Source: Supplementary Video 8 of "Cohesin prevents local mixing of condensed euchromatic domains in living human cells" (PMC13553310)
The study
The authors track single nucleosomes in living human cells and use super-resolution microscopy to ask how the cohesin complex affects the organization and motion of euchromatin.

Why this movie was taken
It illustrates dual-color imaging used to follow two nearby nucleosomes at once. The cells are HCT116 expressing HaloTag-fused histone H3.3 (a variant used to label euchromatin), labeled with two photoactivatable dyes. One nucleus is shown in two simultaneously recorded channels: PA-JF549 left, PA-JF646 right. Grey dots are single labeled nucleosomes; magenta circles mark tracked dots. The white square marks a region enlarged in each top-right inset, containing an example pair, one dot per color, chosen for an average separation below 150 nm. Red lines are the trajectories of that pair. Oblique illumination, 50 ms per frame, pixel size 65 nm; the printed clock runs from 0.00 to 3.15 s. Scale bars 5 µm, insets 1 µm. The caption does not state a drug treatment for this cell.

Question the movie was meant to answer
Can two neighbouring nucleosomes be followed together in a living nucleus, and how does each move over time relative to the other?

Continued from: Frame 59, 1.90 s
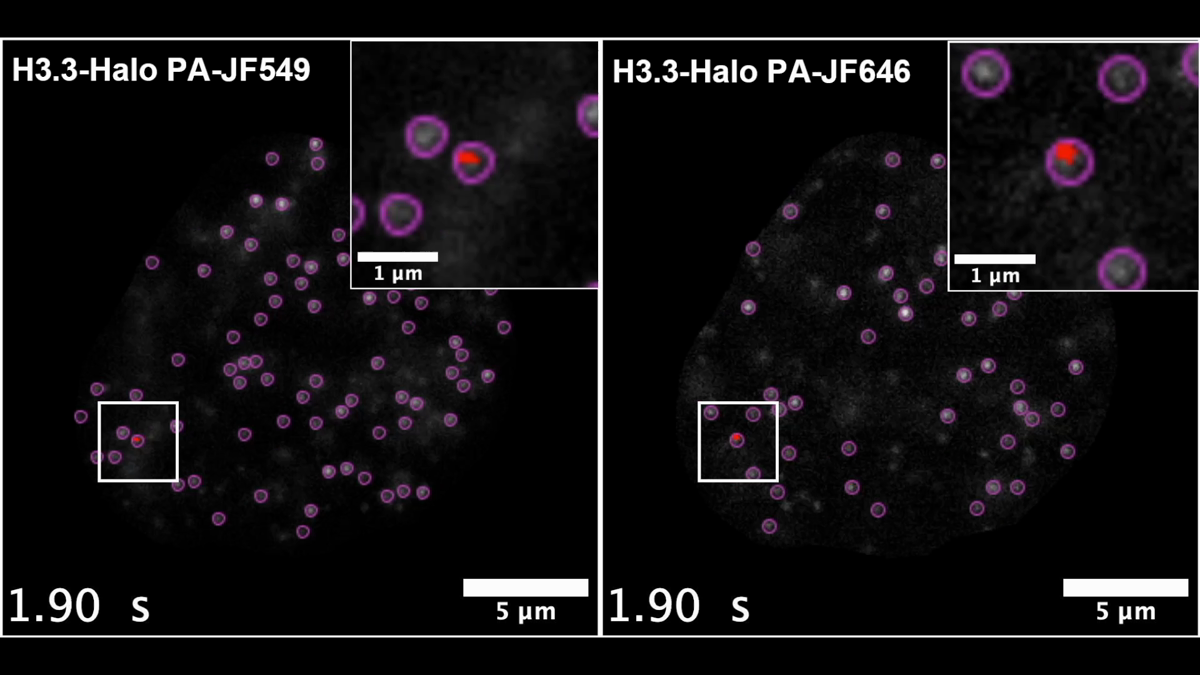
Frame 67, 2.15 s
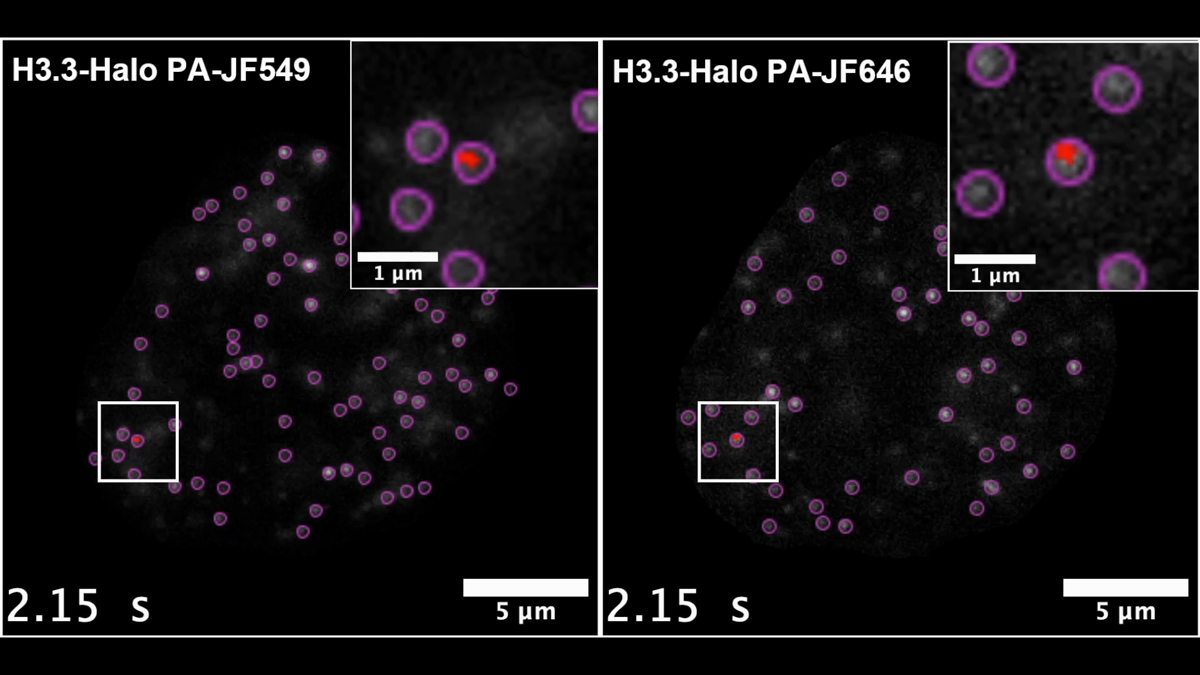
Tethering still dominates: after 43 steps the pair ends where it stood at 1.90 s, less than 0.1 µm apart. At 1.95 s both nucleosomes step about one camera pixel in the same direction along the nuclear edge. The PA-JF549 member undoes this at 2.00 s and repeats the flicker at 2.05–2.10 s, whereas the PA-JF646 member holds the new position until it returns at 2.15 s. A shared step is thus followed by separate relaxation. Separation opens to just over 0.1 µm and closes again, as expected for segments that flex separately but are pulled back by the fibre and its surroundings.

Some nearby chromatin moves further. A PA-JF549 nucleosome about 1.1 µm away steps roughly 0.15 µm, mostly toward the interior, between 2.05 and 2.15 s, and a newly detected PA-JF646 one about 1.2 µm away shifts by a similar distance. Others about 0.6 µm away hardly move. Local crowding or tethering might differ, but chance could produce this over so few steps.

Another PA-JF549 nucleosome, lost at 2.10 s, is redetected within 0.1 µm at 2.15 s, again fitting blinking or brief defocus.

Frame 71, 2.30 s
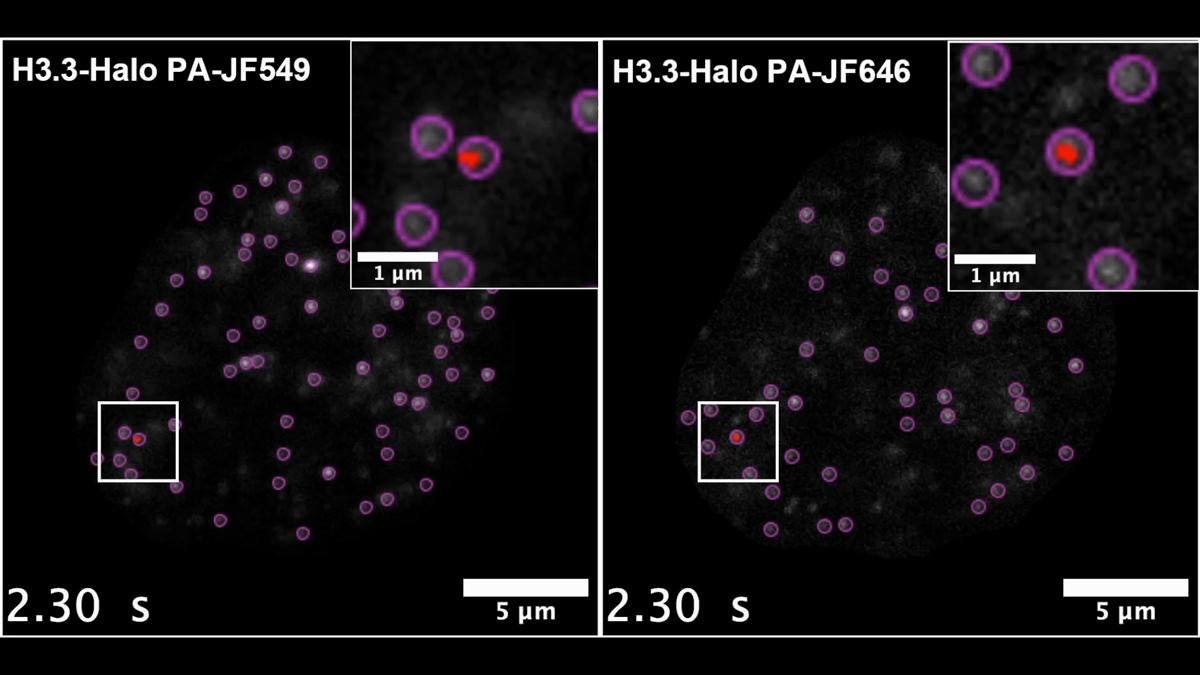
The tethered pair flexes in the same general direction along the edge, but its two members take different steps, so coupling remains loose. The PA-JF646 nucleosome shifts about one camera pixel along the nuclear edge at 2.20 s and again at 2.30 s, about 0.13 µm in total, with a one-pixel flick inward at 2.20 s that reverses at 2.25 s. Its PA-JF549 partner makes one move, inward and along the edge, at 2.25 s, just as PA-JF646 steps back edgeward. Their separation grows from under 0.1 µm to about 0.15 µm, still within the range explored earlier.

A PA-JF646 neighbour about 1.2 µm away makes similar along-edge steps at 2.20 and 2.30 s, hinting at a local chromatin flex. However, a PA-JF549 neighbour about 1 µm away moves roughly 0.2 µm, mostly the opposite way, arguing against rigid regional drift. Thermal motion of partly connected segments could explain both.

Another PA-JF549 neighbour is lost at 2.20 s and redetected about 0.1 µm away at 2.30 s, again fitting blinking or brief defocus.

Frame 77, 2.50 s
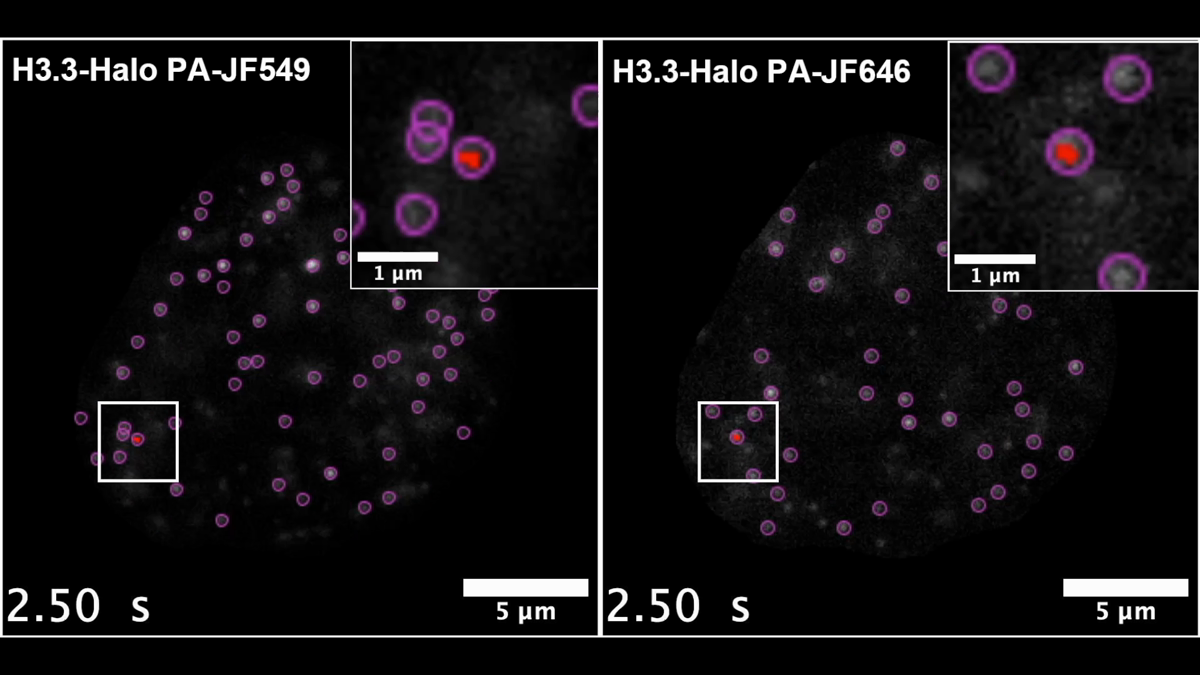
The pair shows its best-matched joint movement here, though the coupling again lasts only a moment. Both nucleosomes hold still at 2.35 s. At 2.40 s both shift about one camera pixel toward the nuclear edge and one along it. By 2.45 s both have undone the along-edge part. Through these two moves their relative position does not measurably change, staying about 0.15 µm apart. They then part ways: the PA-JF646 member returns inward by 2.50 s, while its PA-JF549 partner keeps the edgeward offset, and their separation falls to just over 0.1 µm.

A PA-JF549 neighbour about 0.9 µm away moves roughly 0.2 µm the opposite way along the edge at 2.40 s and partly returns at 2.45 s, and nucleosomes across the nucleus show no common shift, so rigid drift cannot explain the pair's movement. A local chromatin flex that briefly carries both segments is plausible, with each then relaxing on its own tether. The steps are still close to one pixel, so chance agreement remains possible.

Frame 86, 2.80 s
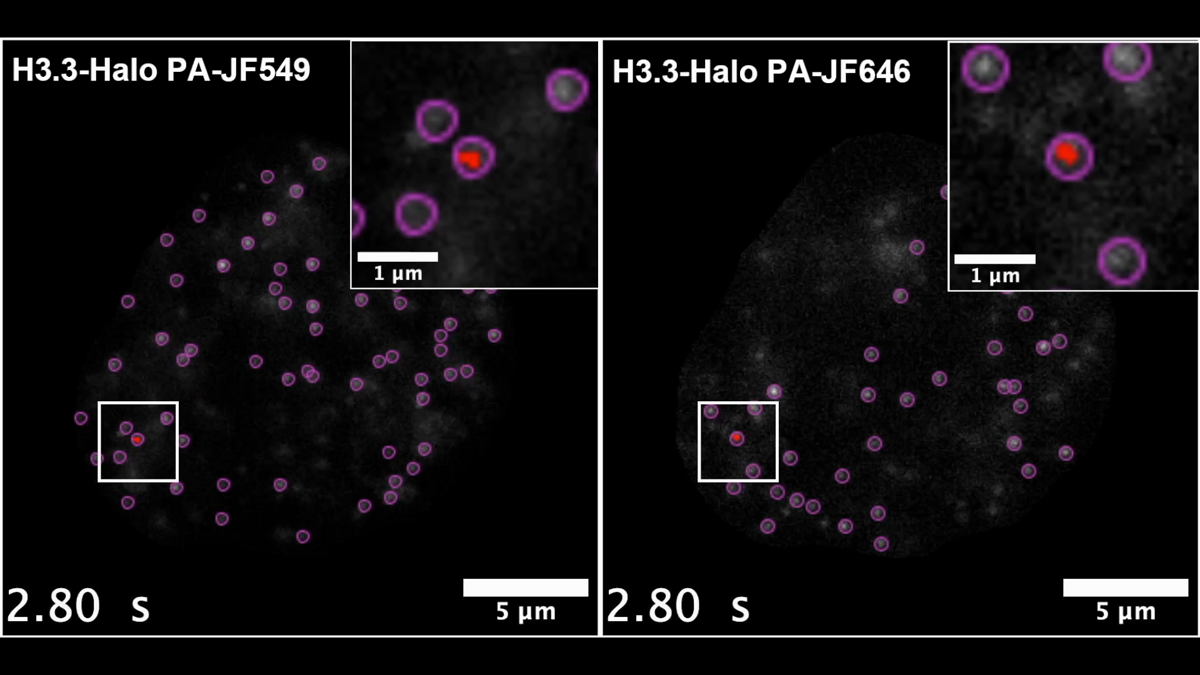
The pair again moves unequally: the PA-JF549 nucleosome makes no resolvable move throughout, while its PA-JF646 partner flexes around it. PA-JF646 steps toward the nuclear edge at 2.55 s, then along it by 2.60 s, opening the separation to about 0.2 µm, the widest so far. It springs back at 2.65 s, both inward and along the edge, flicks edgeward once more at 2.70 s, and by 2.75 s has moved inward and one pixel beyond its start along the edge, leaving the two less than 0.1 µm apart at 2.80 s. Such closing fits two tethered segments returning within overlapping confinement, with no net escape after 56 steps.

The PA-JF646 neighbours within about 1.7 µm also make one- or two-pixel along-edge moves at 2.60 s and at least partly reverse by 2.70 s. Nucleosomes across the nucleus show no common shift, so a regional chromatin flex may contribute to that part of the excursion, although the still partner argues against rigid motion. A PA-JF646 neighbour about 1.3 µm away moves roughly 0.25 µm along the edge overall, showing that this region does not move as one.

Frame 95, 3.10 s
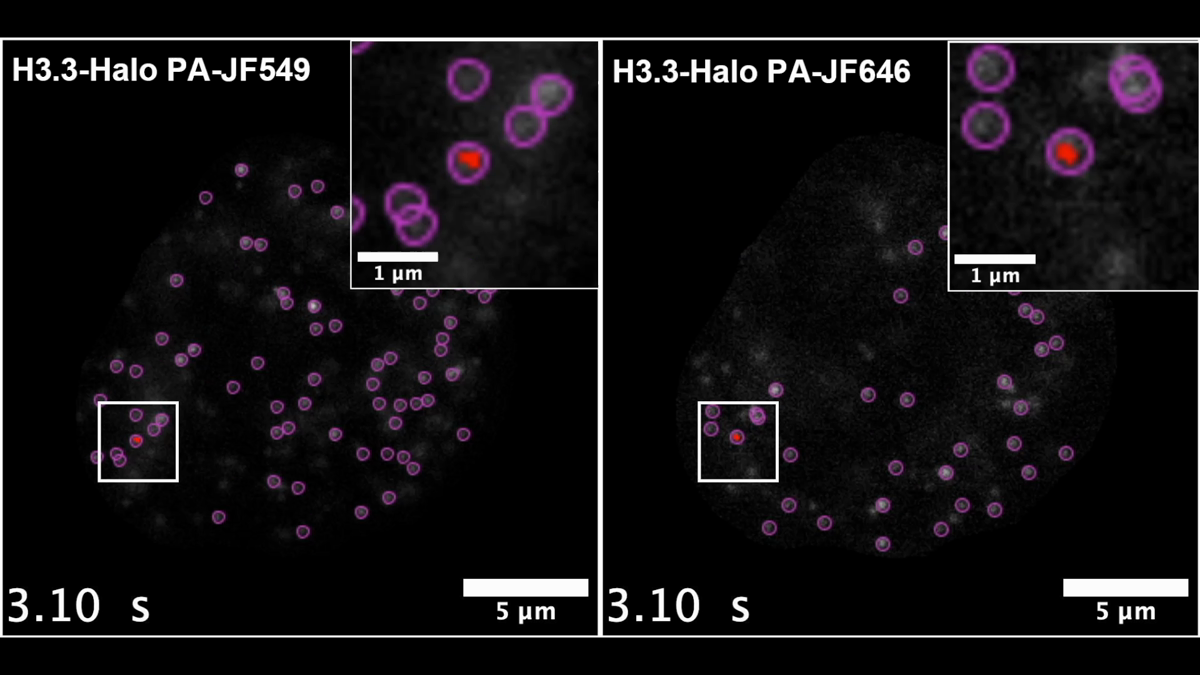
The pair briefly shares two steps and then pulls apart, again showing loose, short-lived coupling. At 2.85 s both nucleosomes shift about one camera pixel in the same direction along the nuclear edge, the PA-JF549 member also stepping inward. At 2.90 s both step about one pixel toward the edge, and both hold at 2.95 s. At 3.00 s they diverge: the PA-JF646 member returns inward while keeping its along-edge offset, and the PA-JF549 member moves back and edgeward. By 3.10 s, after a flick inward at 3.05 s, PA-JF549 lies beyond its starting point the opposite way. From less than 0.1 µm, separation opens to about 0.16 µm, among the widest so far, yet both remain caged after 62 steps.

A PA-JF549 neighbour about 1 µm away and a PA-JF646 neighbour about 1.4 µm away drift 0.13–0.2 µm against the shared along-edge step by 3.00 s, so rigid regional drift cannot explain it. Partly connected segments flexing thermally on separate tethers is plausible, although chance agreement remains possible for such small shared steps.

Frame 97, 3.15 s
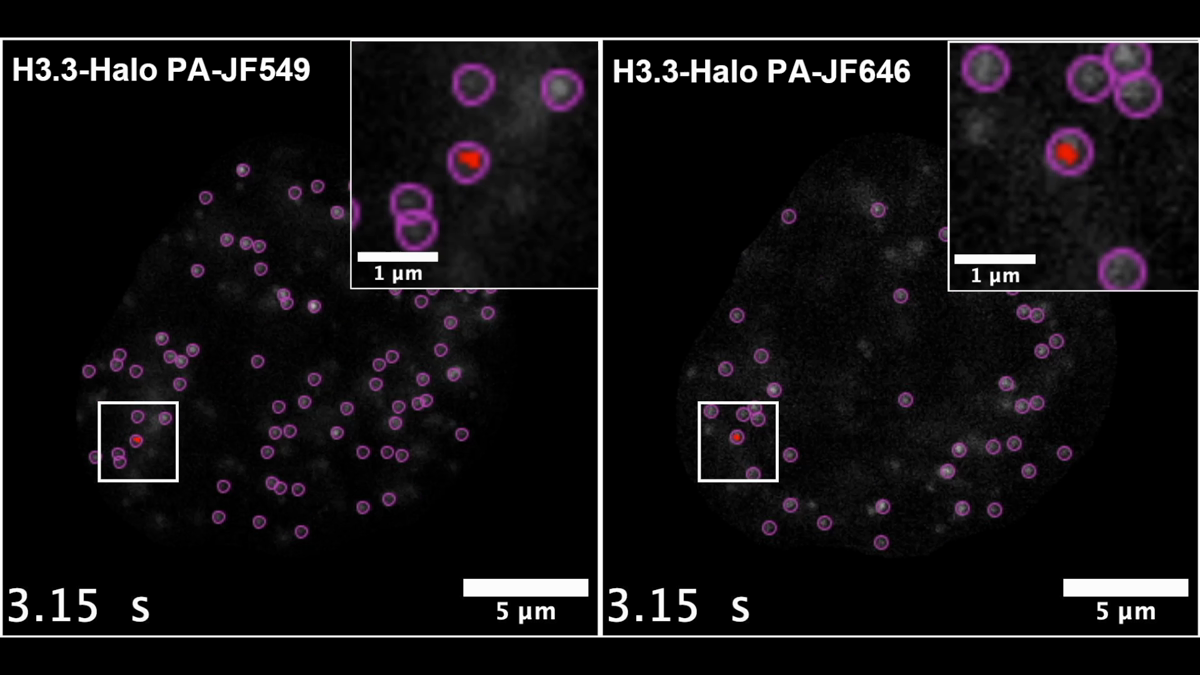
The tethered pair ends the movie still caged: neither nucleosome makes a resolvable move in this last 50 ms step, and they stay about 0.15 µm apart. After 63 steps each path remains a knot roughly 0.2–0.3 µm across, so the fibre and its surroundings let each segment flex but not wander.

Nearby PA-JF549 nucleosomes shift about 0.1–0.15 µm in differing directions meanwhile, which fits local rather than rigid motion. Others are lost, and a PA-JF646 dot is now tracked where faint haze lay before, again fitting blinking or movement through focus.

Taken together, the movie shows that two neighbours can be followed at once, sharing occasional steps but often moving separately. This suits loosely connected segments better than a rigid block. However, the pair was chosen for a small average separation, so its staying close is partly selection. One pair, with steps near localization error, cannot measure the coupling or show cohesin's role in it.

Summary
H3.3-HaloTag marks single nucleosomes, probably mostly in euchromatin. Because they sit on a continuous DNA fibre, thermal kicks can shift them but the fibre and its surroundings hold them back. At 0.00 s the chosen pair lies about 0.1 µm apart, a couple of micrometres inside the nuclear edge. By 0.15–0.30 s each path is a compact knot, and at 3.15 s it is still only about 0.2–0.3 µm across. Mean square displacement flattens near 0.01 µm² by about 1 s, showing confinement rather than free travel. Inside that space the partners move differently. The PA-JF646 member shifts inward by 0.85 s, then passes back across its partner by 1.05 s. Separation averages about 0.1 µm, falling below 0.1 µm (0.70, 0.90, 1.90, 2.80 s) and reaching about 0.15–0.2 µm (2.60, 3.10 s). Occasional small steps are shared (1.25, 1.40, 1.70, 1.95, 2.40, 2.85 and 2.90 s) but soon uncouple. Loosely connected, tethered segments would behave this way. Dots come and go throughout, probably through blinking, bleaching, activation or movement through focus.

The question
Partly answered. The movie clearly shows that two neighbours can be followed together: both trajectories run from 0.05 to 3.15 s. Each nucleosome jiggles within a small region. Relative to each other they mostly move separately, best seen at 0.85–1.05 s and 2.55–2.80 s, with the best-matched shared steps at 2.40–2.45 s. Of 62 steps, 10 carry both partly the same way and 3 partly opposite ways; in the rest at least one is still or they move at right angles. That excess is only slightly more than expected when one track is shifted in time. Nucleosomes across the nucleus show no common drift that could produce it. How strongly the pair is coupled remains unresolved, because positions are drawn only to the nearest 65 nm pixel and the absolute separation also depends on channel alignment. This is one pair, selected for small average separation, so its closeness is partly built in. Physical linkage, cohesin's role and active forces are not tested.

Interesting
1. Shared steps cluster late: all lie after 0.9 s, and the 2.40–2.45 s movement left the pair's relative position unchanged. Coupling might come and go as local contacts form and break. Low confidence, since chance could do this. An apparent delay at 1.40–1.50 s is not repeated: over the whole pair of tracks, agreement is greatest with no delay. Test step correlations against separation across many pairs, with fixed cells and dual-dye beads as controls.

2. Some neighbours moved 0.15–0.2 µm at 2.05–2.15 s while the PA-JF549 member only flickered. This may be ordinary variation between nucleosomes rather than regional differences in tethering, because over the longer tracks in this nucleus neighbours within 1 µm were not detectably more alike in mobility than distant ones. Low confidence either way. Map displacements from many long tracks, with a lamina marker and after cohesin depletion.

3. A patch about 2 µm wide, interior to the boxed region, holds no tracked nucleosome in either channel over the whole movie, somewhat larger than the next gaps (about 1.7 µm). It could be a nucleolus or another chromatin-poor compartment. Low to moderate confidence, because sampling and focus also matter. Accumulate localizations over more frames alongside nucleolar and DNA markers.

